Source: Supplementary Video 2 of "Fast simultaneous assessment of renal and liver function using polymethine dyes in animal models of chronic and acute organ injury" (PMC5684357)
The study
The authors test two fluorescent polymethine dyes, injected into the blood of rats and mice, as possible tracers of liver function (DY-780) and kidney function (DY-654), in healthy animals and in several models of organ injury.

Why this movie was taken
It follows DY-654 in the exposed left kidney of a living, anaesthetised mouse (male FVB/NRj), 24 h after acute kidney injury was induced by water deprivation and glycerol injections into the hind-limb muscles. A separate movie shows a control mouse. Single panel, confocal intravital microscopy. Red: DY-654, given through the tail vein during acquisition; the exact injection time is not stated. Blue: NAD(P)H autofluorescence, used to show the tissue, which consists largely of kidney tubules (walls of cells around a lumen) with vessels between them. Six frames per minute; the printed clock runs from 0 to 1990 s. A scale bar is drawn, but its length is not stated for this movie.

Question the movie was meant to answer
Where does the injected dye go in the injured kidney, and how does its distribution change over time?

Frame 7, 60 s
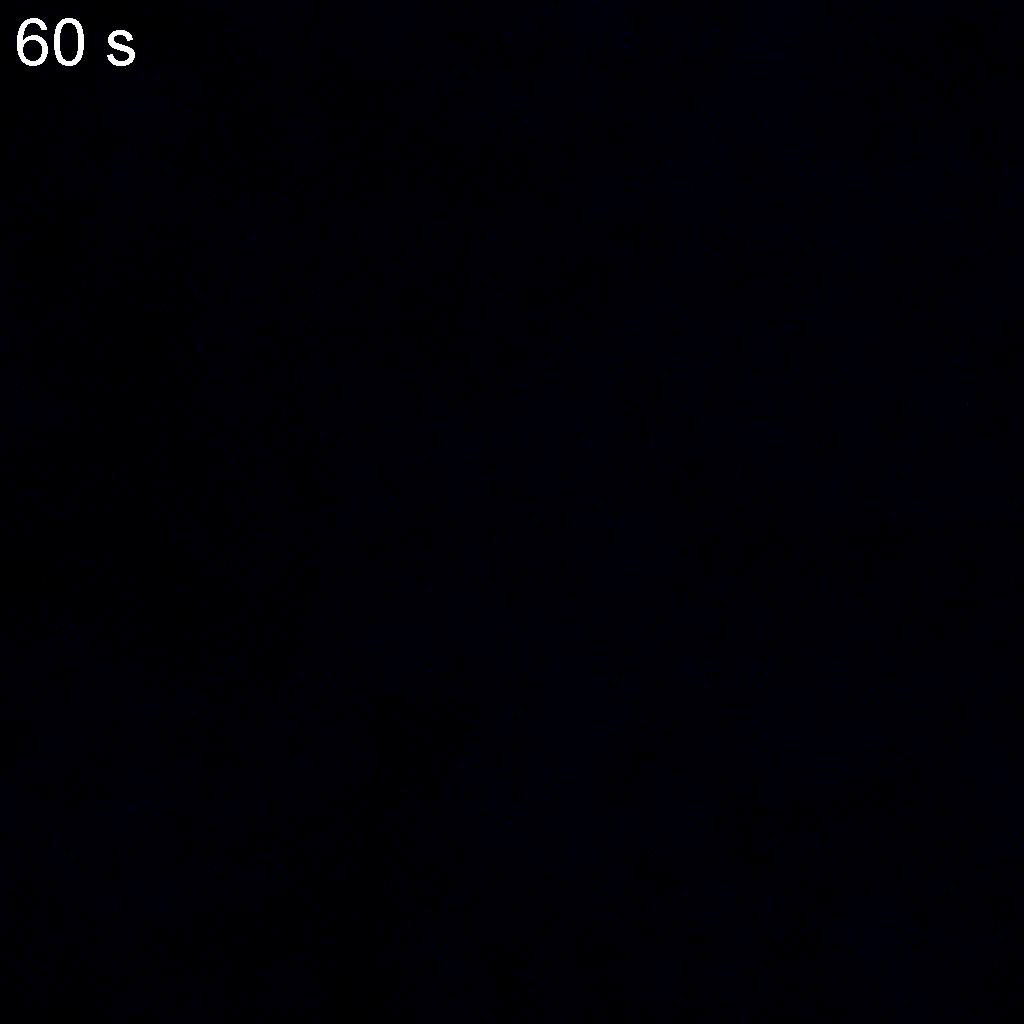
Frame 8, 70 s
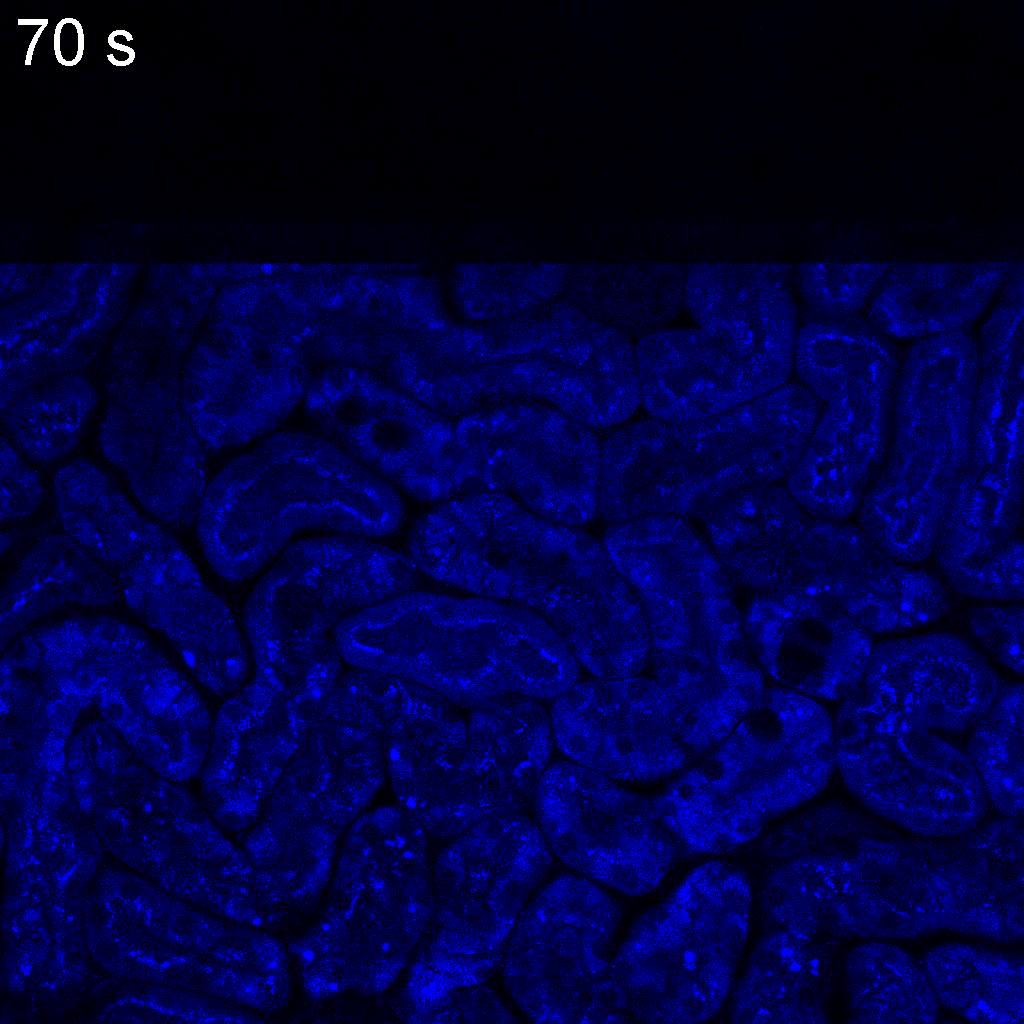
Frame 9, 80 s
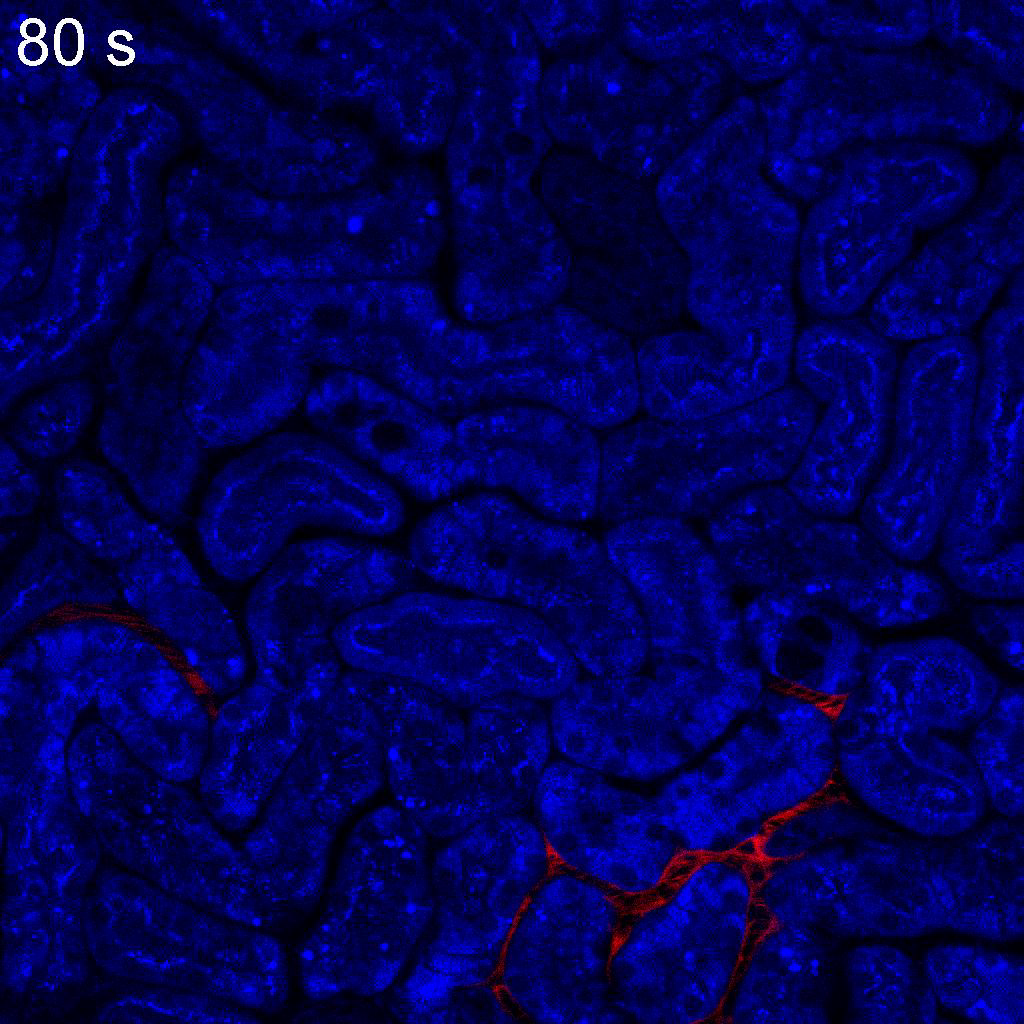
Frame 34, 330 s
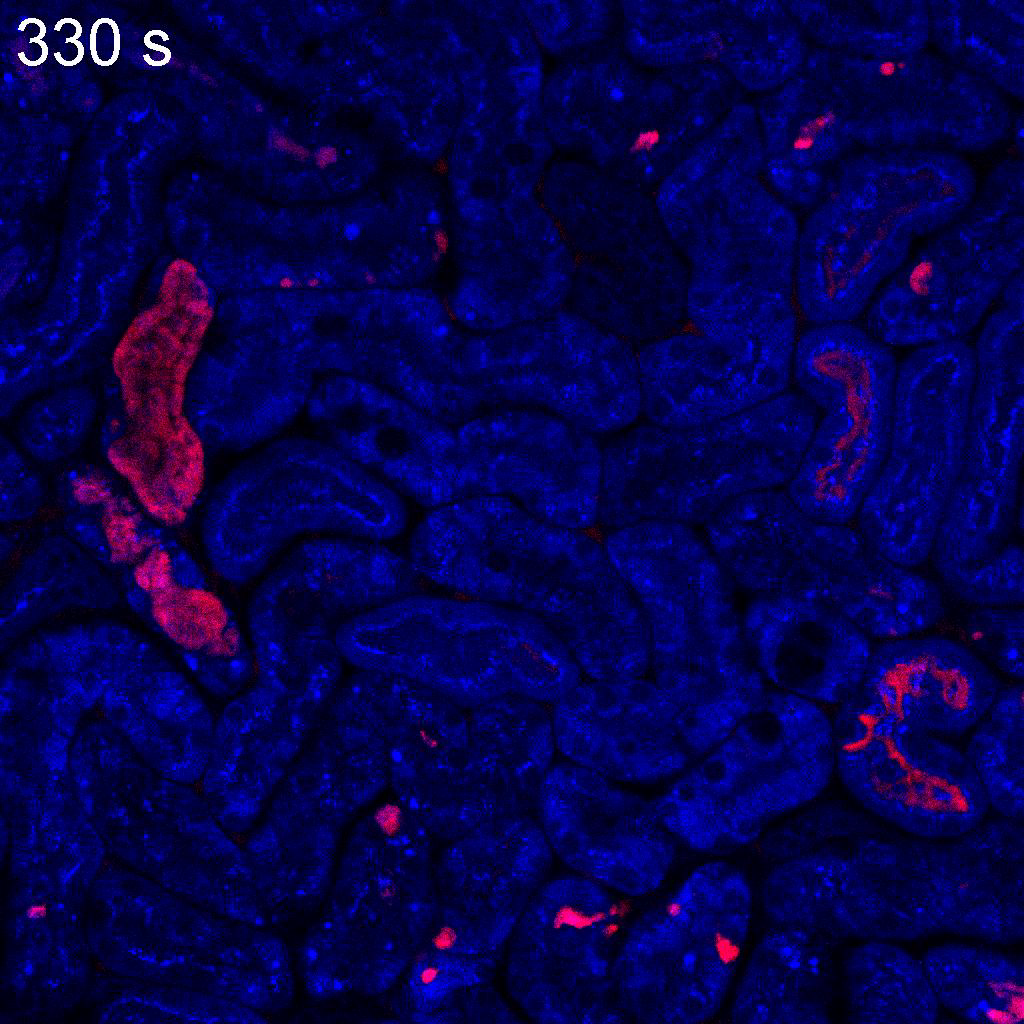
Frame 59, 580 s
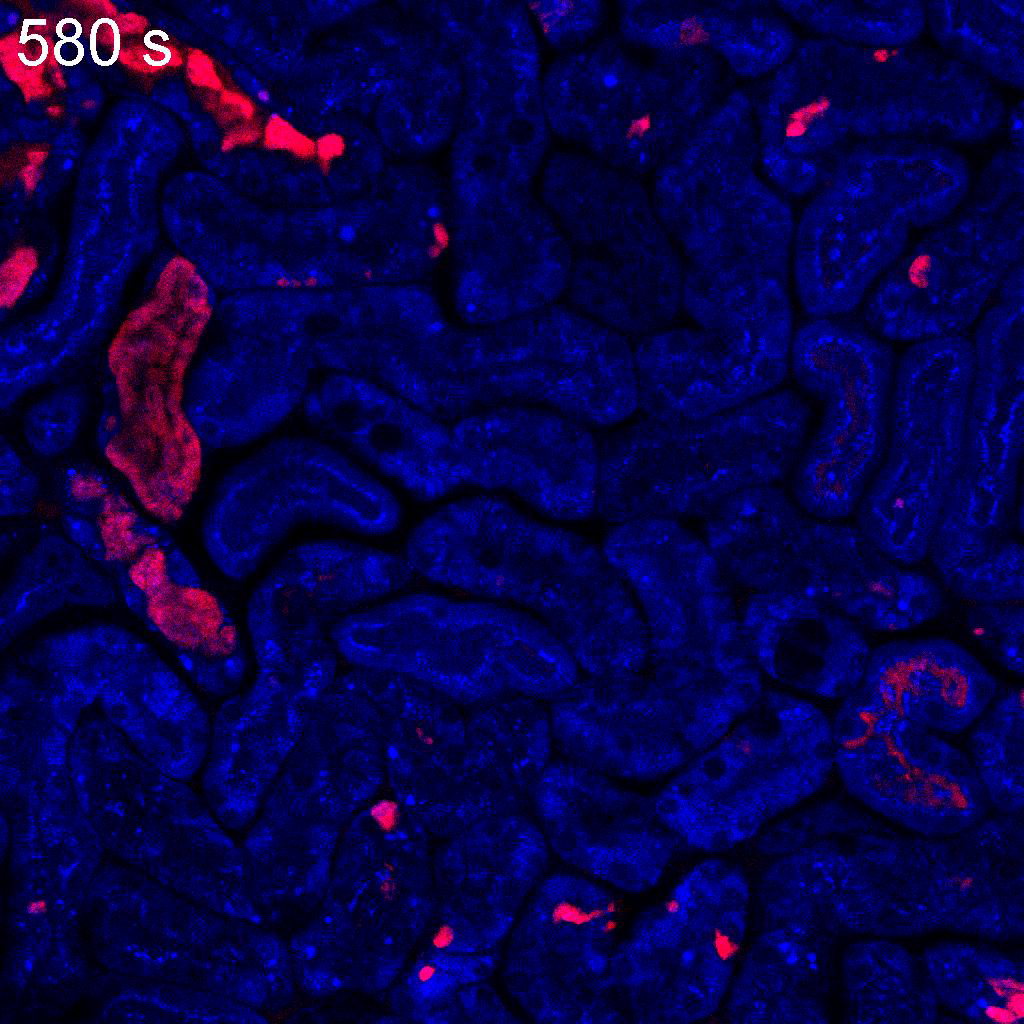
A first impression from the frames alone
Capillary dye almost vanishes within about 40 s, yet bright luminal pulses keep coming for about 30 min. Seen: DY-654 outlines only some capillaries at 80-90 s, is nearly gone by 120 s and returns in weaker waves until about 240 s. Later luminal slugs (580, 620, 710, 840, 1000, 1540, 1620, 1880 s) have no visible capillary counterpart. Known: if filtration is impaired, a tracer cleared by the kidney should stay longer in plasma. Inference: the brief capillary signal probably reports failing or intermittent perfusion of this patch rather than fast plasma clearance. The late pulses would then be filtrate stored upstream and concentrated by water reabsorption. A low dose, or plasma dye below the display threshold, could look the same.

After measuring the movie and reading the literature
Injured kidney's capillaries refill in fading 50-second pulses
In one field of one injured mouse kidney, dye-filled blood reached the small vessels in four clear, fading pulses roughly 50 s apart, with the gaps between tubules briefly widening in parts of the field at each pulse, while dye inside the tubules went on moving for half an hour.

What cannot be tested comes first. There is no injection record, blood sample, pressure trace or second injured animal, so the cause of these pulses is open. The count is 4 clear waves in one field of one mouse.

The first reader was right about the pixels and half right about the biology. Dye in the vessels between tubules falls from 34 to 1.7 units within 40 s, against a baseline near 0.6. It returns near 130-140, 180-190 and 230-240 s, each wave weaker, with a faint trace at 280 s. In the lower field, dim and bright capillary pixels keep a stable ratio as signal falls tenfold, so a subtracted display floor is unlikely there; other bands are less stable. The first frame shows dye only in its lower part mostly because dye arrived while the scanner was part-way down the field.

The most informative evidence is in the other colour. Natural tissue fluorescence shows gaps between tubules widening with 4 of 4 waves in three of four boxes, for instance from about 0.04 to 0.11 of a central area at 140 s, then narrowing. This channel does not record the dye. I infer that pulses of blood opened narrowed capillaries. The evidence is local: among dye-free areas only 2 of 4 bands widened clearly, and correlation with dye was weak, 0.30. Gaps were also fairly wide in frame 1, before dye. Complete stasis would have trapped dye, so 'intermittent' fits better than 'failing' perfusion. Supply also fell from pulse to pulse.

Repeated pushes during the manual tail-vein injection could produce both dye and flow pulses (methods). Feedback oscillation has a published period of 30-50 s in rats, but here the rhythm does not persist. Gasping or unstable circulation is also possible.

The control is not a simple opposite. Its capillary dye stays at about 68-104 units from 50 to 140 s, then falls with a time constant of about 21 s, while luminal pulses continue. Loss of vessel dye followed by late luminal signal is thus not specific to injury; the pulsing was seen only in the injured animal.

Late luminal pulses are real, with capillary red near baseline. They are probably filtered dye moving along tubules as gaps reopen from 500 to 1000 s. I found no link to renewed gap opening (52 onset frames, p=0.39), and water reabsorption was not tested.

The paper states that vascular dye is prolonged after injury, and rat plasma agrees; this movie looks opposite. That mismatch is the useful result.

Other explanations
1. Injection given in several small pushes through the tail vein, or dye released stepwise from tail or tubing, each push also briefly raising flow: about 30%, not testable here. For: regular interval, decreasing waves, manual injection on the microscope with interrupted illumination just before (frames 2-8). Against: no injection record; gap narrowing between waves suggests poor filling at baseline, though this is not decisive.
2. Periodic gasps or circulatory fluctuation under anaesthesia: about 10% as the sole cause. For: frame-to-frame motion rises at the waves. Against: motion alone does not bring dye; as a driver of perfusion pulses it merges with the favoured account.
3. Tubuloglomerular feedback oscillation: a possible driver within the favoured account, untested. For: 50 s (0.02 Hz) lies within its published range. Against: only 4 clear cycles, and no 50 s periodicity in the gap signal later.
4. Rapid plasma clearance by this kidney: under 5%. Plasma dye in rats with the same injury was still above half its peak at 15 min (Fig 3C), and refilling waves follow each loss. The species difference limits this.
5. Display floor hiding constant plasma dye: about 5%, given the bottom-band ratio test; it could not explain the refilling waves.
6. Raster timing: explains most of the partial outlining, not the waves.

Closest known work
Nearest, opened (passages read): PMC12128961, peritubular angiography in mouse cisplatin injury; longer time to peak and smaller perfused area. Same: impaired peritubular perfusion in a live injured kidney. Left as new: repeated 50 s fill-and-empty waves after glycerol injury, which the passages read do not mention. PMC5684357 (source, opened): same movie; reports prolonged vascular dye, no pulses. PMC9113743 (opened, passages read): rat renal flow oscillations synchronised across vessels, feedback period 30-50 s, average about 0.027 Hz. Same time scale; differs in being sustained, in rat, by speckle flow. PMC2670312 (opened, passages read): 0.02-0.05 Hz and about 0.01 Hz rhythms in exposed rat kidney. PMC8947765 and PMC8210690 (abstract openings from search only): capillary constriction with no-reflow after ischaemia; filtered dye followed from glomerular capillary to tubule in healthy mice.

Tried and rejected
Late luminal pulses as consequences of unseen perfusion pulses: gap widening around 52 luminal-onset frames did not exceed circular shifts (0.67 vs 0.65, p=0.39), and no four-box mean exceeded 2.5 after 250 s. Single central-box peaks at 570-580, 640, 990 and 1470 s (z 4.2-6.1) looked suggestive but were not shared. Power is limited: the same measure was large at the early waves (3.6) but its short-window shift test gave only p=0.2. A 50 s rhythm through the whole movie: not found. Luminal 50-60 s spacing around 1350-1760 s in two upper-right lumens: no clear autocorrelation peak. Drift as cause of early loss: shifts were under 2 px in the frames checked up to 600 s; later capillary readings used registered frames. Control gap widening as dye cleared: 2 of 3 boxes rose at 150-160 s, the third did not.

